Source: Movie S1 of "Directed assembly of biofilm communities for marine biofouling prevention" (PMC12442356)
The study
The authors grow biofilms of marine bacteria, isolated from ship hulls and from an alga, as single isolates and as mixed communities. They measure biofilm biomass and test how the biofilms affect settlement of barnacle larvae in the laboratory.

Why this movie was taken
It is the no-biofilm reference, to be compared with a companion movie of larvae on a biofilm of one vessel isolate. It films cyprids (the settling larval stage) of the barnacle Amphibalanus improvisus on a clean PVC coupon with no bacteria added. Cyprids carry a pair of modified frontal antennules. In the study's settlement assays, 3-day-old cyprids were placed in a 0.5 mL drop of artificial seawater, 10 per coverslip; whether the movie used exactly this setup is not stated. Single panel; the larvae appear bright on a dark background. No genetic modification or fluorescent marker is described for the larvae. The imaging method, frame interval, playback speed and scale are not given, and no clock or scale bar is visible in the frames supplied.

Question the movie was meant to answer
How do cyprids move and behave at a clean PVC surface without a biofilm?

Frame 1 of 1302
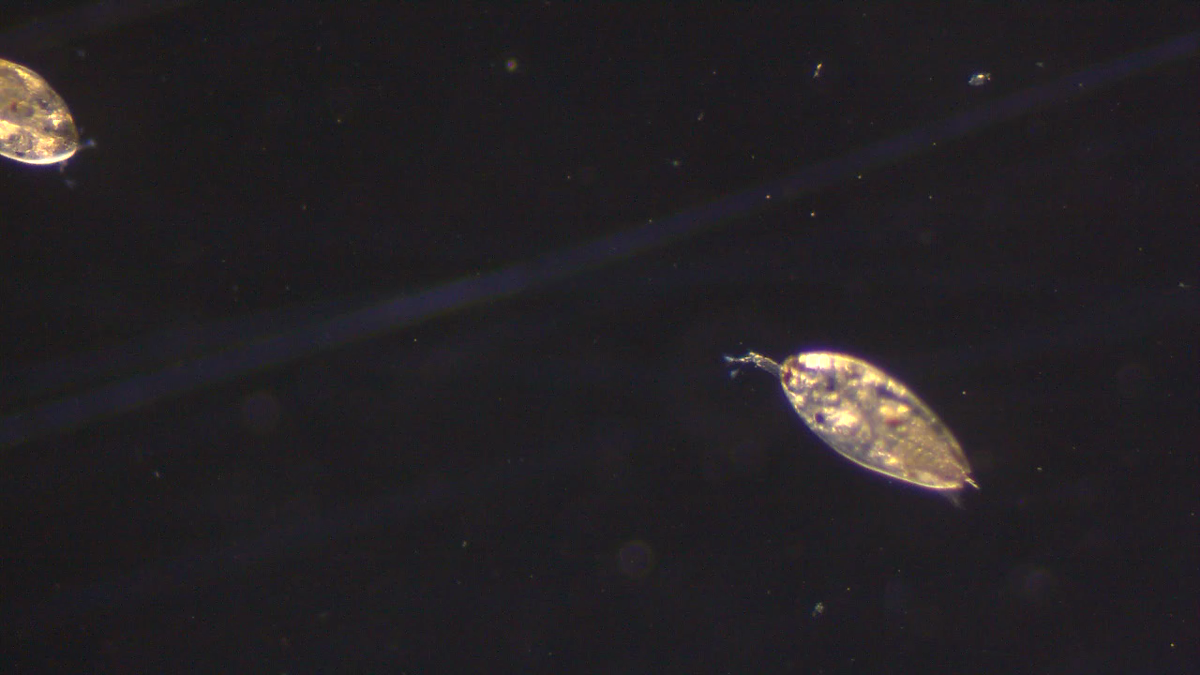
The cyprid is the barnacle's last larval stage. It does not feed, so it must choose a permanent site using stored reserves. In barnacle cyprids generally, six pairs of thoracic limbs drive swimming, while the paired antennules serve as walking legs and sense organs. Each antennule ends in an attachment disc that sticks temporarily through secreted adhesive proteins, and setae on the disc and the fourth segment sample chemistry and texture. An acceptable surface triggers release of permanent cement and then metamorphosis. Biofilms can promote or discourage that decision, so this movie asks what the larvae do on bare PVC, where bacterial cues have not been added.

The fully visible cyprid has its antennules pushed well out in front of the spindle-shaped carapace, their jointed ends spread, a posture suited to exploring. Scattered light picks out bright granular material in the body, probably including lipid reserves, a dark spot that is probably a compound eye, and small appendages at the tail, likely the caudal rami. A second larva is only partly in view, with fine appendages showing at its exposed end. Both are still free-form cyprids with no sign of metamorphosis, but one frame cannot show whether the antennules are touching the plastic, stepping or merely extended.

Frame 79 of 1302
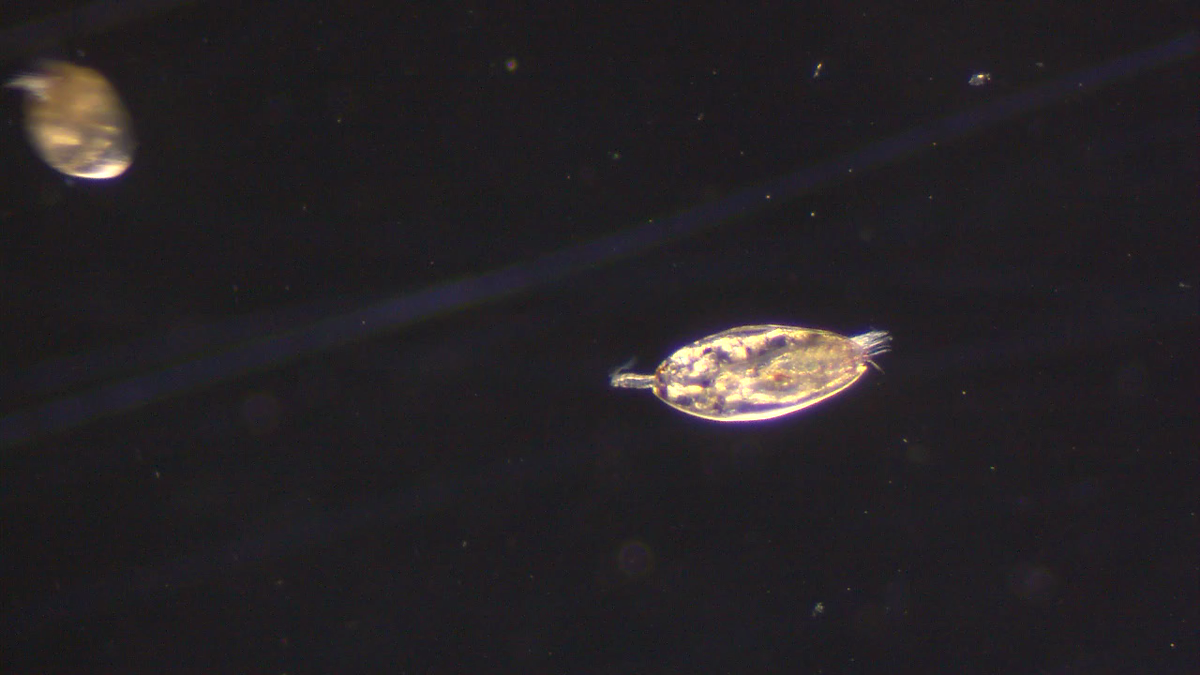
The cyprid breaks off its pause in bursts of movement, then resumes reaching with its antennules, as expected of a larva still testing the surface. It barely moves at first, then surges forward by about half a body length and the extended antennules mostly disappear from view. Next it drops back and tips steeply, its body foreshortened and its rear out of focus, while a brush of setae, probably the thoracic limbs, flares behind it. An antennule tip reappears sharp close to its original spot. The head had meanwhile gone past that spot by more than the antennules were seen to reach, so the disc more likely let go and touched down again than served as a pivot throughout.

The larva then settles flat on a new heading, about half a body length from its start. At the end its antennules lengthen while the body hardly moves, which fits reaching or probing better than swimming; adhesion itself cannot be seen. The other cyprid does not wander: it swings in from the edge with its limb setae blurred, its antennules briefly pointing the other way, then returns to almost exactly its old place and swings in once more. Neither has committed to this spot.

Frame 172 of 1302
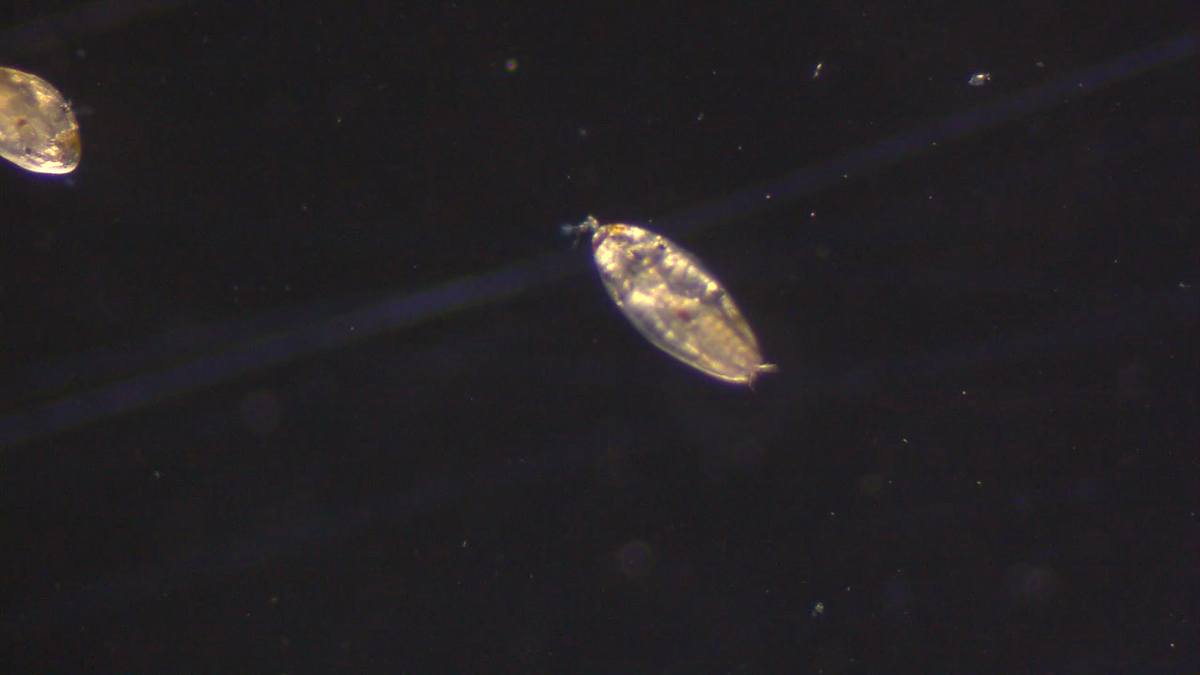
The cyprid alternates between changing heading and holding on while it probes, and here the evidence for temporary attachment gets stronger. It first draws its antennules in and blurs. It then reappears turned to a new heading with a brush of setae behind, probably its thoracic limbs, whose beating would power such a turn.

The antennules then reach forward again, and the tip stays at nearly the same spot for about half of the interval while the body shifts and swings behind it. A freely floating larva would be unlikely to keep its tip that still, so an attachment disc is probably gripping the plastic, although adhesive is not visible. The hold is brief: the larva then advances about half a body length, antennules still leading, so it has not cemented itself. With the setal brush now mostly withdrawn, stepping is plausible, but a short limb stroke could also explain the advance.

The other cyprid swings into view once more with setae flared behind it, then drops back and barely moves. Before and after this swing a fine tip at its head end, probably an antennule, lies at the same spot, so it too seems to pivot on an antennular hold instead of travelling.

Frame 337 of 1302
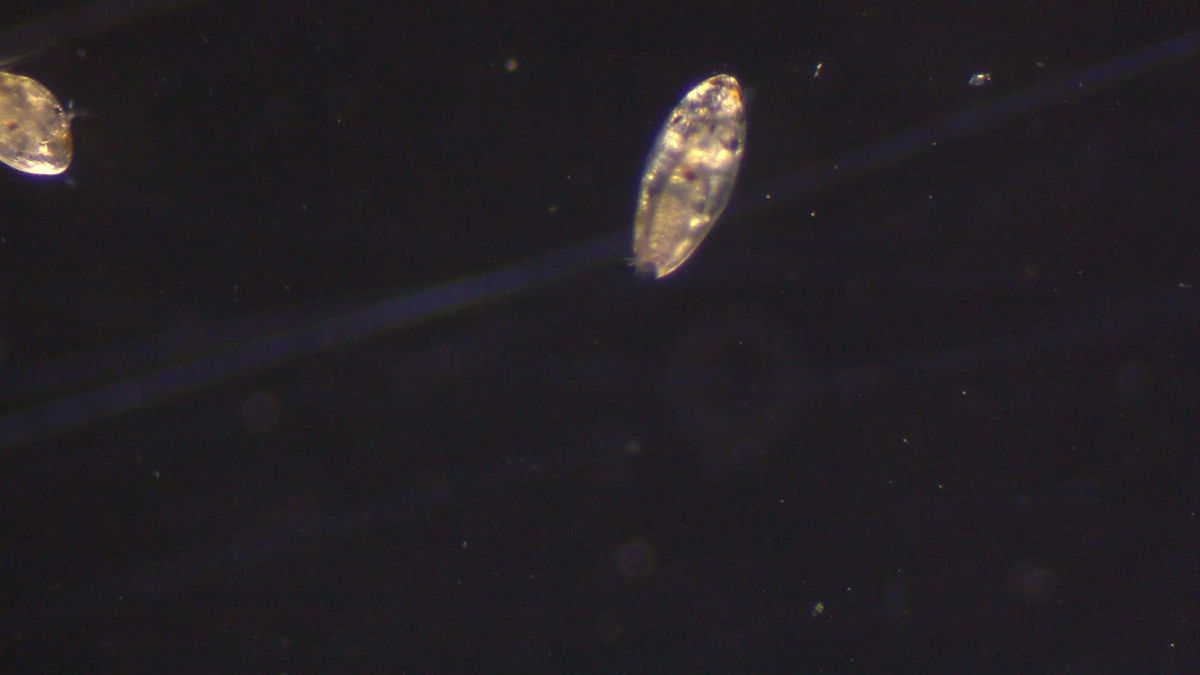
The cyprid searches this small patch intensively, shuttling between two contact spots before it moves on. At first it lengthens its antennules ahead with little body movement. Twice it then drops back with the body tilted and blurred, and each time its antennule tips come down at almost the same rear spot, about 0.6 of a body length behind the forward one. That is too far for the forward contact to have held. After both retreats it reaches forward to almost exactly the same forward place, the second time in a series of short advances with the body following its tips, as in stepping. The discs therefore probably let go and touch down again, a reversible contact, not cement.

During the second visit the rear swings across while the antennule tips shift only slightly, which again suggests pivoting on a temporary grip. The larva finally pitches up with a blurred rear and moves forward about half a body length, turning as it goes. Its antennules lead during this move and are tucked away only at the end. The pitch and blur make a thoracic-limb stroke likely, but stepping cannot be excluded. The other cyprid stays near its spot at the edge, showing only small shifts.

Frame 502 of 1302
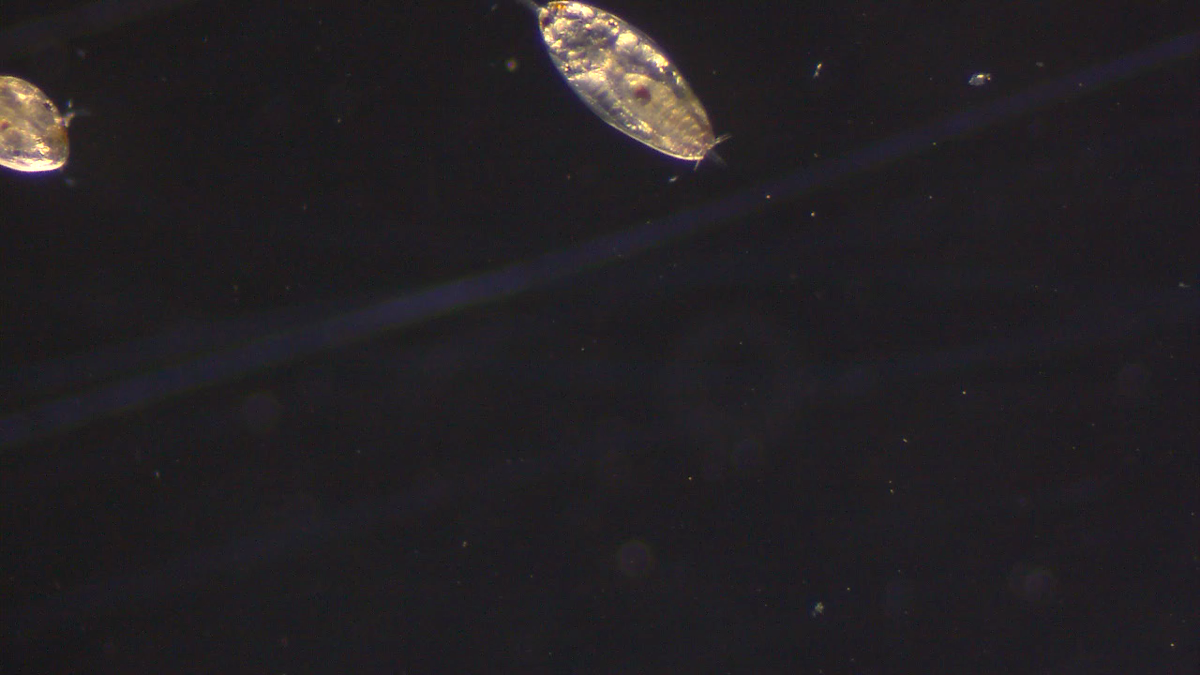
The cyprid repeats the cycle of probing, brief holding and release at several neighbouring places, then moves on without committing. Its antennules reappear in front while the body has hardly shifted, so they had been folded or hidden, not lost to view by travel. The larva does not stay anchored there: it drops back, recovers, then drops back over a third of a body length and plants its antennules at a new spot, where the tips stay still while the body swings and a brush of setae shows behind. It then reaches forward more than half a body length on a new heading and holds there for longer, rolling behind nearly still tips.

Next it tips up so steeply that its body looks round, swings through about a right angle and places its antennules most of a body length away, so the earlier hold has been released. There the tips again stay nearly still while the body retreats slightly, before it advances about half a body length with an antennule still leading. That posture fits walking, but a thoracic-limb stroke could also drive it. The other cyprid remains at the edge, moving only slightly, with its head-end tip still at the same spot.

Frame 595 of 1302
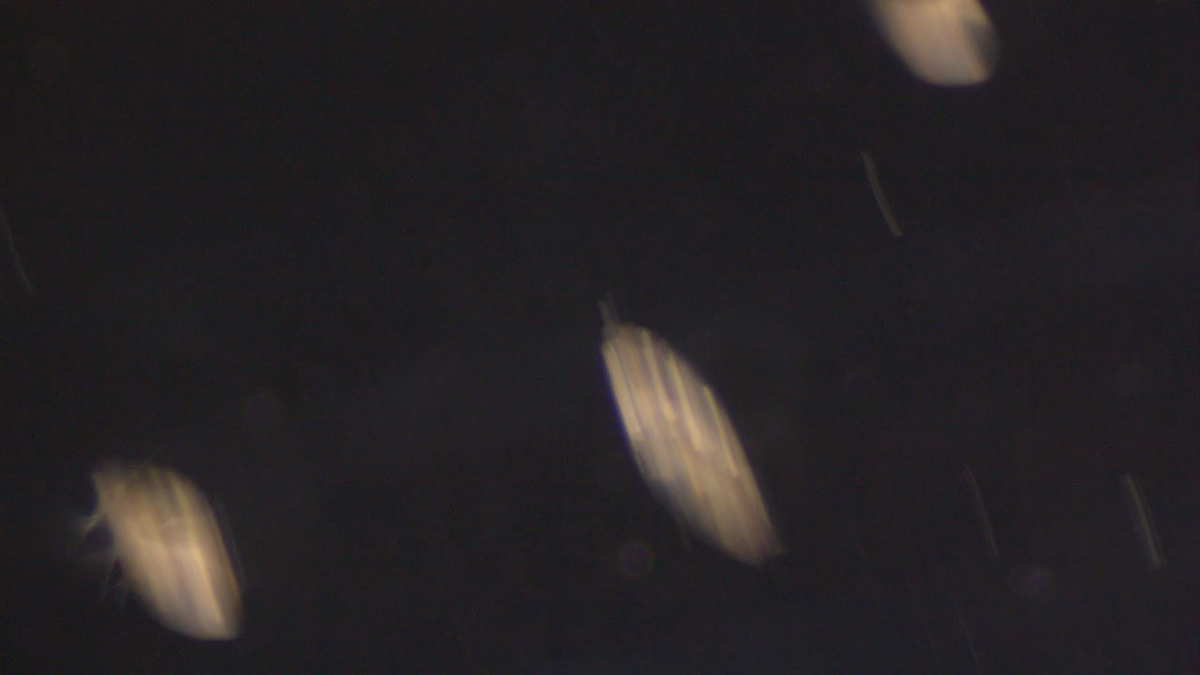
The cyprid holds its place for a while, then makes another short advance, still searching. At first its body hardly moves while its tail appendages, probably the caudal rami with some thoracic setae, spread and then fold together. It then blurs while nearby particles and the other larva stay sharp, so this is real movement. It ends up roughly half a body length farther on, head first. The folded appendages would reduce drag, but with the head out of view, a thoracic-limb stroke cannot be told from antennular stepping.

The large displacement at the end is not swimming: all the larvae and particles streak in parallel, so the sample or camera was moved. The searching cyprid is now wholly in view, an antennule still projecting ahead of it. Its neighbour also shows more of its body, with fine appendages along one side, and a third larva comes partly into view. None shows visible metamorphosis. Travelling with the particles does not show that the larvae are attached.

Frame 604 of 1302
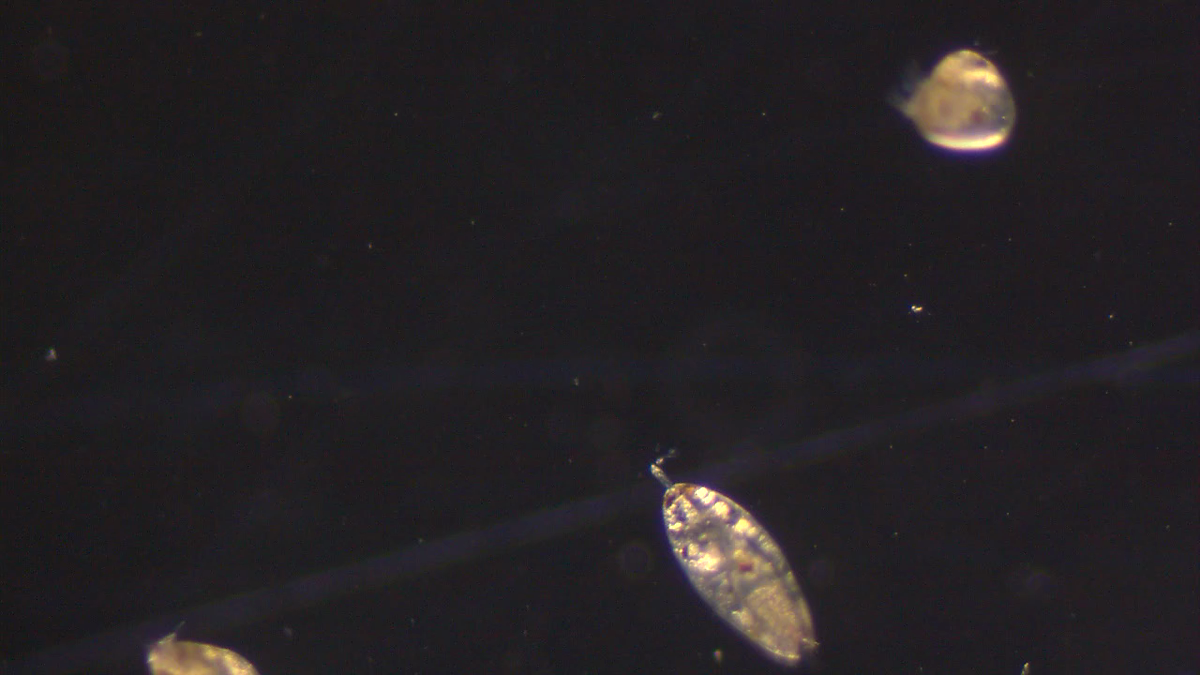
The searching cyprid stays put here and keeps probing. Nearly all its displacement comes from the sample or camera, because the nearby particles and faint line shift with it and its antennule keeps about the same offset from them. The larva also holds its heading, with no sign of a swimming burst. Once the view steadies, the antennule is still extended, bent at a joint with its end segments splayed, the posture used for touching and sensing a surface. A hold by the attachment disc would fit, but so would resting on the plastic, since the shift was not a test of grip.

The third larva is now wholly in view. Its rounded outline probably means that it is tilted or seen nearly end-on, not metamorphosing, because a fringe of fine appendages, likely thoracic setae, still projects from one side. Whether these limbs are beating cannot be told. The neighbour is only partly visible. None has visibly metamorphosed.

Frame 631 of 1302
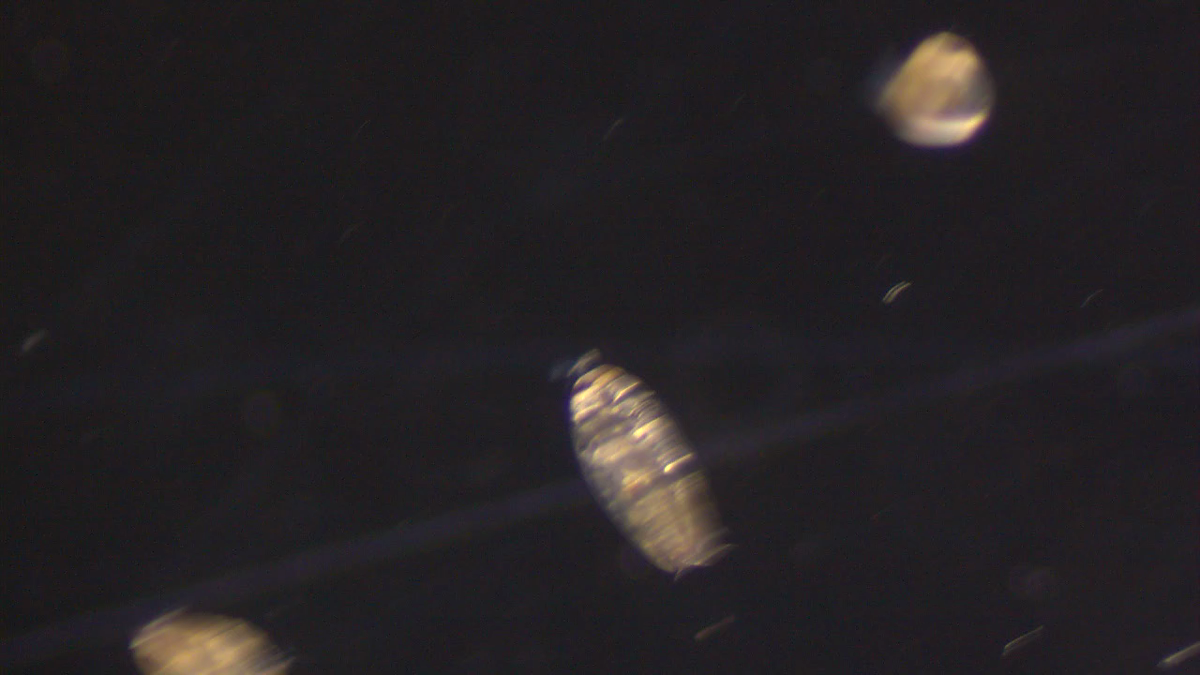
The searching cyprid again goes from holding and probing to letting go and moving on, still without committing. After the sample or camera movement stops, its antennule tips stay nearly still through three samples. In the last of these the body blurs while the tips and nearby particles remain sharp, so the larva is probably rolling or jerking against a disc that grips the plastic. It then advances about half a body length relative to the particles, with the antennules drawn in close, so any grip has been released. A thoracic-limb stroke or a quick step could have moved it. Its final displacement mostly follows another shift of the whole view.

The partly visible neighbour twice fans out blurred setae, probably beating thoracic limbs, yet hardly travels. Its antennules may be holding it, but weak strokes would look similar. The third larva briefly shows a full spindle shape and then looks round again, supporting the earlier reading that it was tilted rather than metamorphosing.

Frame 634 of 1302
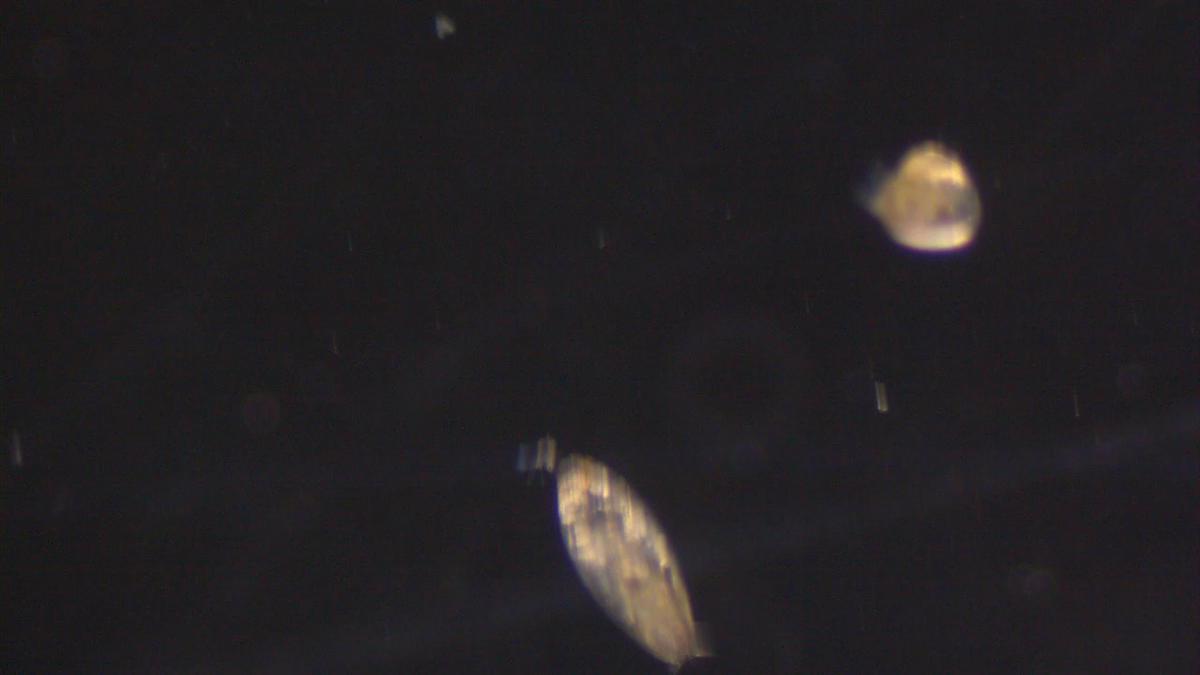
The searching cyprid begins reaching again almost as soon as it stops advancing, so the short move led back into probing rather than a longer swim. Nearly all its displacement is the view shifting, since the particles and the third larva move the same way by about the same amount. Measured against those particles, the body barely travels and keeps its heading, while the antennules, drawn close to the head before, now project clearly ahead and to one side. That is probably active extension to bring the attachment discs and their sensory setae to a fresh spot, though a slight roll could also expose them. Contact or grip cannot be judged while everything is streaked; the streaks also make the apparent narrowing of the body unreliable.

The third larva keeps its tilted, rounded outline, with a tuft, likely thoracic setae, still projecting from one side; beating cannot be told. The neighbour left view because of the shift, not demonstrably by swimming.

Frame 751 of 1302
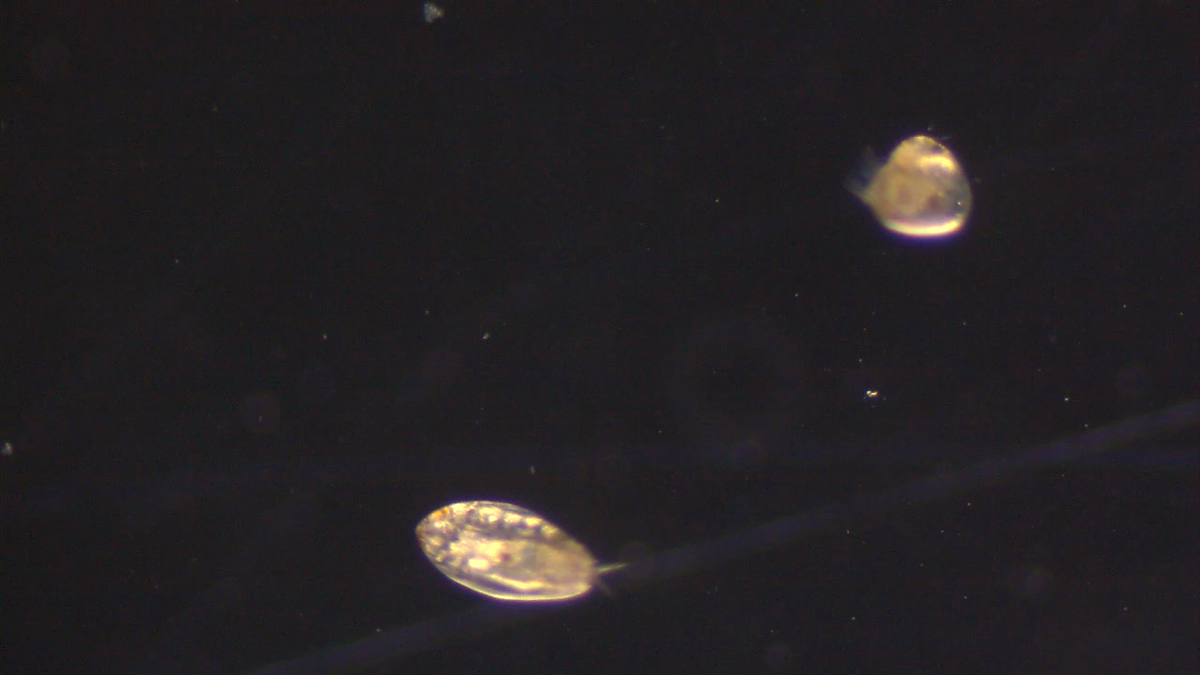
The searching cyprid again holds, releases and advances, without committing itself. The view is steady now, so these movements are its own. Its antennules project with their ends splayed, which confirms that it was reaching earlier. It then blurs, drops back about a quarter of a body length and tips up steeply. Its body whirls about antennule tips that stay almost still, and it reappears turned, reaching about two fifths of a body length from the first spot, so the first contact was released.

The tips then stay nearly still for a long stretch while the body tilts and setae at the rear fan out and fold, consistent with a disc gripping the plastic. Finally the larva lunges about half a body length, its head passing over that spot. The body is pitched and blurred during the lunge and a bright brush of setae is thrust out behind, so the thoracic limbs are probably driving it, while the antennules disappear from view.

The third larva shows a brief haze of setae, probably its thoracic limbs beating. It then lowers into a full spindle with splayed antennules at its head end, and tips back up to its rounded outline. This supports tilt, not metamorphosis, and suggests that it pivots on its antennules.

